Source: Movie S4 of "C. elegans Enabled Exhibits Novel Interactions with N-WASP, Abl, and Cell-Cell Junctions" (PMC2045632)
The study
The authors film living C. elegans embryos during ventral enclosure, when epidermal cells migrate towards the ventral midline, and test what UNC-34/Enabled and WSP-1 (the N-WASP homolog), two actin regulators, do in epidermal cell protrusion, migration and junction formation.

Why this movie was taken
It shows an unc-34(gm104) mutant embryo also treated with wsp-1 RNAi, for comparison with a wild-type movie. GFP comes from dlg-1Δ7::gfp, described as a dlg-1 transcriptional reporter and used to view epidermal cells and their protrusions; it does not report UNC-34 or actin. The authors call the protrusive region of the two pairs of ventral leading cells the leading cell protrusive zone; pocket cells lie posterior to them. Single greyscale panel, projected spinning-disc confocal stacks, ventral view, anterior to the upper left. Frames are 50 s apart; the printed clock runs from about 6 s to 4572 s (about 76 min). No scale bar. Bright objects at the upper right are not identified.

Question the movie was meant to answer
What do the protrusions of the ventral epidermal cells look like, and how do they and the cells behave over time, in this embryo?

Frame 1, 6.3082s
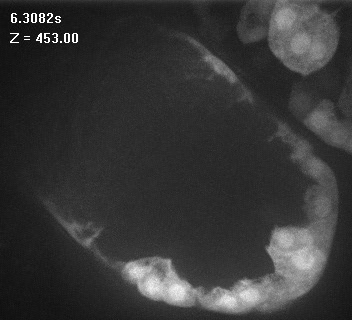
Ventral enclosure is about to close, or fail to close, the belly of this embryo. The epidermis is born dorsally as a sheet, and its free edges normally spread around both flanks to meet at the ventral midline. In wild type, two pairs of anterior leading cells crawl first over underlying neuroblasts on actin-rich protrusions and join their partners across the midline; the pocket cells behind then close the remaining gap. WSP-1 activates the Arp2/3 complex, which nucleates branched actin, while UNC-34 promotes filament elongation at the leading edge. Removing UNC-34 and depleting WSP-1 asks whether the cells can still protrude, migrate and form junctions.

At this point the ventral surface is wide open. The dlg-1 reporter fills epidermal cytoplasm and is brighter in the nuclei, outlining a rim of cells along both flanks and around the posterior, while the unlabelled interior is presumably neuroblasts and other internal cells. The epidermal margins are not inert: the anterior flank cells, probably including leading cells, carry short, ragged projections, and some posterior cells have small pointed corners. On the flank facing the neighbouring bright objects, the most anterior cell also sends out a faint, thin thread nearly as long as its visible body. It still spans only a small part of the opening. One frame cannot show whether these protrusions are stunted by the double loss or simply early, nor whether they are productive.

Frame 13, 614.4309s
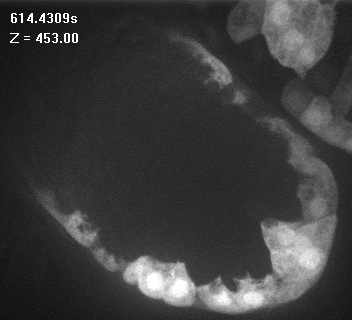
The epidermal cells can still build and remodel protrusions, but over ten minutes this buys them almost no ground. The longest one fails: on the flank facing the neighbouring bright objects, the anterior cell holds out a faint, thin arc about as long as its body, clearest near 113 and 263 s and gone by about 363 s, leaving short teeth. It could be a filament or the rim of a thin sheet. At the posterior rim, a low, ruffled edge sharpens from about 400 s into short spikes that change shape between frames, and a neighbouring posterior flank cell replaces its mid-edge point with a modest pointed anterior corner.

Such turnover suggests that actin assembly continues despite loss of UNC-34 and depletion of WSP-1. The WAVE/SCAR complex, without which epidermal migration fails completely in other work (PMC3410845), probably supplies much of it, although residual WSP-1 is possible.

The anterior flank cells show slightly more of their bodies ventrally, but the gap between the flanks narrows by only a few percent. In the companion wild-type movie, the leading fronts nearly halve their gap over the same time, so migration here looks slow. No cell has met a contralateral partner, so midline junction formation remains untested.

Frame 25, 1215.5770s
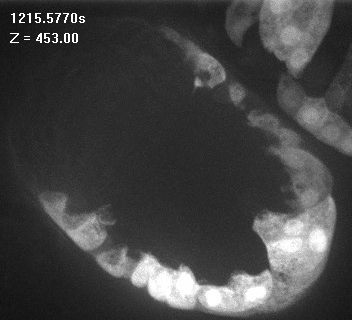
The ventral cells keep remodelling their protrusions, but most of this activity does not hold ground. On the flank facing the neighbouring bright objects (the near flank), the anterior cell, probably a leading cell, puts out a fringe of fine projections around 915 s. By about 1015 s the fringe becomes a loop, which folds back to a bright knob with a short spike. By 1215 s the cell front nearly rings a round dark space, as though the folding protrusion were enclosing fluid. The far flank's anterior cells now carry a curled, loop-like protrusion too. Folding back would fit protrusions that adhere poorly to the underlying neuroblasts, though this reporter shows neither adhesion nor actin.

At the posterior rim, spikes persist until about 815 s, then give way to a blunter ruffled edge. The pointed posterior flank corner also blunts, while the margin behind it stays smooth and becomes concave, perhaps under actomyosin tension.

Both anterior flanks show some net advance, clearest on the far flank, yet the gap between them has narrowed by only about an eighth since the start. In the companion wild-type movie, opposite leading fronts are nearly touching after the same 20 minutes. No contralateral cells have met here.

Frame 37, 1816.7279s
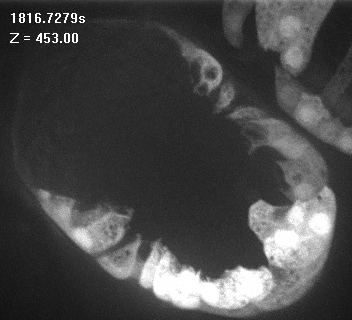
The epidermis is now gaining ground from both flanks, slowly and unevenly. On the far flank, two bright nuclei become visible in the advancing anterior group, which matches the two leading cells per side in the companion wild-type movie, so this is probably the leading pair. Its body and frilled front move toward the midline, and the triangular cell behind stretches into a point. On the near flank, facing the neighbouring bright objects, mid-flank cells extend broad, jagged fronts ending in tapered spikes, most clearly after about 1500 s. Because both margins move inward, rolling alone cannot explain the advance, so some migration persists despite loss of UNC-34 and depletion of WSP-1. The flank-to-flank gap is now about a quarter narrower than at the start.

Dark clefts flank the triangular cell, but the wild-type embryo has the same clefts beside the pale cell behind its leading pair, so they probably mark dim or unlabelled cells rather than separation. The near flank's anterior cell keeps rebuilding loops and short spikes without comparable progress. Its round dark compartment, fully ringed by about 1265 s, persists throughout.

On the posterior flank, the corner swells into a rounded lobe, its brief point near 1516 s not lasting. Rim spikes also come and go. The opening remains wide, with no contralateral contact.

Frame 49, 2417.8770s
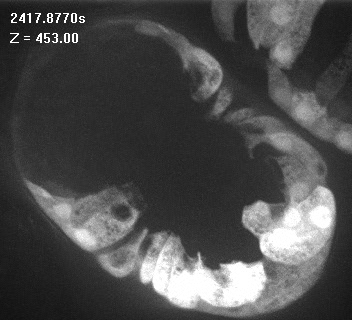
Both flanks advance at first, but after about 2000 s only the far one keeps moving, so migration becomes lopsided. There the probable leading pair moves its body a little further toward the midline behind a faint, ruffled veil, and its triangular neighbour lengthens its point. Two cells behind them stretch into parallel columns, as the pocket cells do in the companion wild-type movie, suggesting that they too are being drawn ventrally.

From about 2170 s, a dark space at the leading pair's front becomes enclosed by a rim and then rounds up. A ruffle may have folded back and trapped fluid, as in macropinocytosis, but a vacuole or a gap between overlapping folds would look the same. Wild-type leading cells enclose similar dark spaces just before they meet, so the compartment itself need not be a defect of the double loss. Across the belly, the most anterior cell's loops collapse into a blunt, cup-like front around more than one dark compartment, and the mid-flank cell keeps a hooked spike without gaining clear ground.

At the posterior rim, a slender spike emerges after about 2200 s, while the rounded lobe protrudes slightly more on a narrowing neck. The opening stays wide, though its anterior gap is now about a third narrower than at the start, and no contralateral cells touch.

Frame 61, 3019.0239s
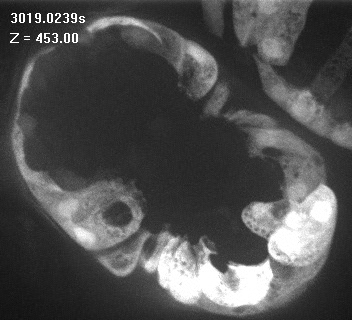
The rim cells near the posterior end now protrude most productively, while the leading pair slows to a ruffling standstill. One rim cell's slender spike broadens by about 2518 s into a forked, veil-like tip, which persists as the cell extends toward the open belly. Its anterior neighbours lengthen and crowd into parallel columns, while the edge behind it becomes a smooth, taut-looking notch. Cells with lowered actin-regulator function can therefore still make a lasting protrusion, but it draws in only a local part of the margin.

The far flank's probable leading pair keeps a frilled front and gains only a little more ground. Its round dark compartment grows by about three quarters over these ten minutes. That growth favours a fluid-filled vacuole over a gap between folds; fused macropinosomes or cell stress could feed it, and small dark spots in the posterior lobe might be related. On the near mid-flank, the hooked spike bends across the notch beside it. By about 2770 s it closes off an elongated dark pocket that persists, and its tip shrinks to a ragged stub. Protrusions can thus bridge to their own or a same-side neighbour's margin.

From about 2600 s, labelled cells become visible along both sides of the head, through spreading, rising reporter expression or embryo movement. No contralateral cells meet.

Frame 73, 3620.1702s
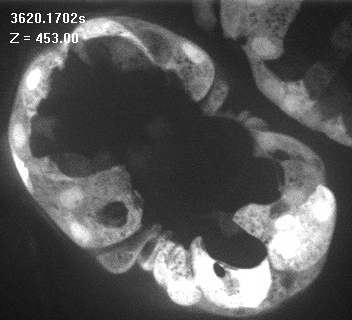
The epidermis around the head is now the most active part of the sheet. From about 3220 s, cells on both sides of the head broaden inward behind toothed fronts, and their bright nuclei come into view. Movement from both sides favours spreading over rolling, although head tilt or rising reporter expression could contribute. The dimmer patches further in are probably deeper dlg-1-expressing cells.

At the posterior rim, the forked protrusion and a short spur from the other side of the notch meet, enclosing a dark hole by about 3220 s and leaving a smooth, concave edge that looks taut. The hole persists, so the margin has met or overlapped a same-side part rather than a contralateral partner. The posterior lobe reshapes into a point, and a dim tongue appears ahead of it, either a thin extension or a deeper labelled cell.

The probable leading pair's front becomes less frilled and extends slightly toward the head, but gains nothing toward the midline. Its dark compartment changes shape but no longer swells.

The mid-body begins to lose ground. On the near flank, the dim epidermal strips joining its anterior and posterior parts shrink by about a quarter and draw out into a thin thread. Across the belly, the triangular cell's point stops advancing and slips back slightly. The belly remains open.

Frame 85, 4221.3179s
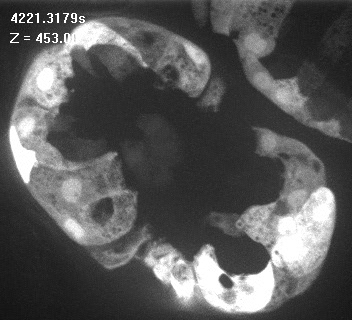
The embryo is still reshaping its epidermis at the head, while the mid-body margins draw back on both flanks. On one side of the head, a brightly labelled cell steadily broadens inward behind a toothed front. From about 4020 s a dark line sharpens between it and the cell behind, which could be a fold, an overlap or a weakening contact.

On the near flank, the thinning bridge of dim epidermis reduces to a thread and disappears by about 4070 s, leaving an apparent gap. At the same level on the far flank, the triangular cell narrows and its point recedes, and from about 3920 s the crowded column cells begin to lose their dorsal-side ends. The gap there is about a tenth wider than ten minutes earlier. Loss on both sides, with flank nuclei shifting little, argues against rolling. Dorsal retraction of the mid-body epidermis, or tearing on the near flank, fits better, although sinking out of the imaged depth remains possible.

The anterior cells on the near flank take on more dark, round compartments. One begins as a bite in the margin near 3720 s and is ringed by about 4070 s, supporting fold-back of a protrusion as a source. The probable leading pair's compartment shrinks by about a quarter, and its front gains no ground toward the midline. The posterior hole persists, and no contralateral cells meet.

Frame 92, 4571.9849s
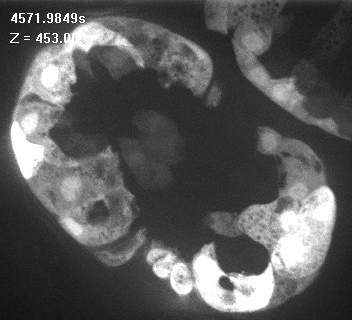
The epidermis ends the movie with its belly open and its mid-body cells losing extension rather than gaining ground. The crowded cells near the posterior rim, earlier drawn into columns, finish losing their tapered dorsal-side ends and are compact ovals with clearer gaps around them by about 4420 s. That suggests lost tension or weakened attachment, although cell death or movement out of focus is possible. The triangular cell beside them keeps narrowing, and on the opposite flank the last dim patch behind the anterior cells shrinks further. Because both flanks lose visible epidermis at the same level, dorsal retraction is a reasonable guess. In the companion dorsal view of another embryo of this genotype, the epidermis ends up gathered into a compact dorsal ring.

At the head, the dark line behind the bright cell widens into a wedge at its outer end, favouring a fold or partial separation over simple overlap. The probable leading pair's compartment becomes less sharply bounded, while its front stays ragged without advancing. Deeper dim cells become more visible, probably through rising reporter expression or tilt.

Over 76 minutes, these cells protrude, ruffle and migrate locally, but no contralateral pair meets, whereas the leading fronts in the companion wild-type movie meet after about 20 minutes. Midline junction formation was therefore never tested here, and dividing the failure between the two genes needs single-loss comparisons.

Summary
Ventral enclosure requires epidermal cells from both flanks to crawl over neuroblasts, meet at the midline and form junctions. In this unc-34 mutant with WSP-1 depletion, the epidermal cells kept changing shape but did not close the belly. Early (6–1215 s), they made ragged projections, spikes, curled loops and one thin arc that collapsed by about 363 s, gaining little ground. From about 1215 to 2418 s, a probable leading pair and its triangular neighbour advanced, as did cells opposite until about 2000 s. By about 3020 s the gap between the anterior flanks was 40% narrower, and it then stalled. Posterior rim cells extended a forked protrusion, which helped enclose a persistent hole by about 3220 s beside a smooth, concave margin. From then on, head epidermis broadened inward while the mid-body margins drew back: a bridge of dim cells on one flank shrank from about 2900 s and was gone by about 4070 s, and opposite, column cells lost their dorsal-side ends from about 3920 s and became ovals by about 4420 s. Rising reporter signal and limited imaging depth complicate late apparent spreading or loss.

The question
The movie answers it mostly. These cells still protrude: jagged fronts at 6 s, loops and ruffles at 1215 s, a hooked spike and frilled front at 2418 s. Protrusions are mostly short and changeable, and few bring lasting advance. Cells migrate slowly: the anterior gap narrowed by about an eighth in the first 20 minutes, whereas in the companion wild-type movie it closed by nearly nine tenths and the leading fronts then met. The belly remains open at 3620 and 4572 s with no contralateral contact, so midline junction formation went untested. This compares one embryo of each kind, with starting stages matched only roughly, and which gene is responsible needs single-loss movies. Leading-cell identity is probable, resting on position and paired nuclei.

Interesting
First, protrusions repeatedly enclosed dark spaces: an anterior cell's loop near 1265 s, the opposite leading pair's front from about 2170 s (growing until about 3000 s, then shrinking after 4020 s), a hooked spike by about 2770 s, and a marginal bite by about 4070 s. Folded or bridging ruffles may trap fluid. Wild-type leading cells also enclose such spaces as they meet, so this is not peculiar to the double loss. Confidence is moderate for fold-back, low for macropinocytosis. Membrane and endosome markers with fluid dye could test this.

Second, the posterior margin became smooth and concave beside a persistent protrusion (3220–4572 s). Actomyosin tension could pull it taut, since myosin gathers at wild-type pocket-cell fronts (PMC7710025), though the fold itself might shape it. Confidence is low to moderate; laser cutting and myosin imaging would test tension.

Third, both flanks lost visible epidermis at the same mid-body level late on, re-widening the gap there by about a fifth between 3020 and 4221 s, while flank nuclei hardly moved. This favours dorsal retraction of an unanchored sheet over rolling, but death, tearing or sinking out of depth could look similar. Confidence is low to moderate; junction, membrane and cell-death markers in full stacks, viewed from both sides, would distinguish them.

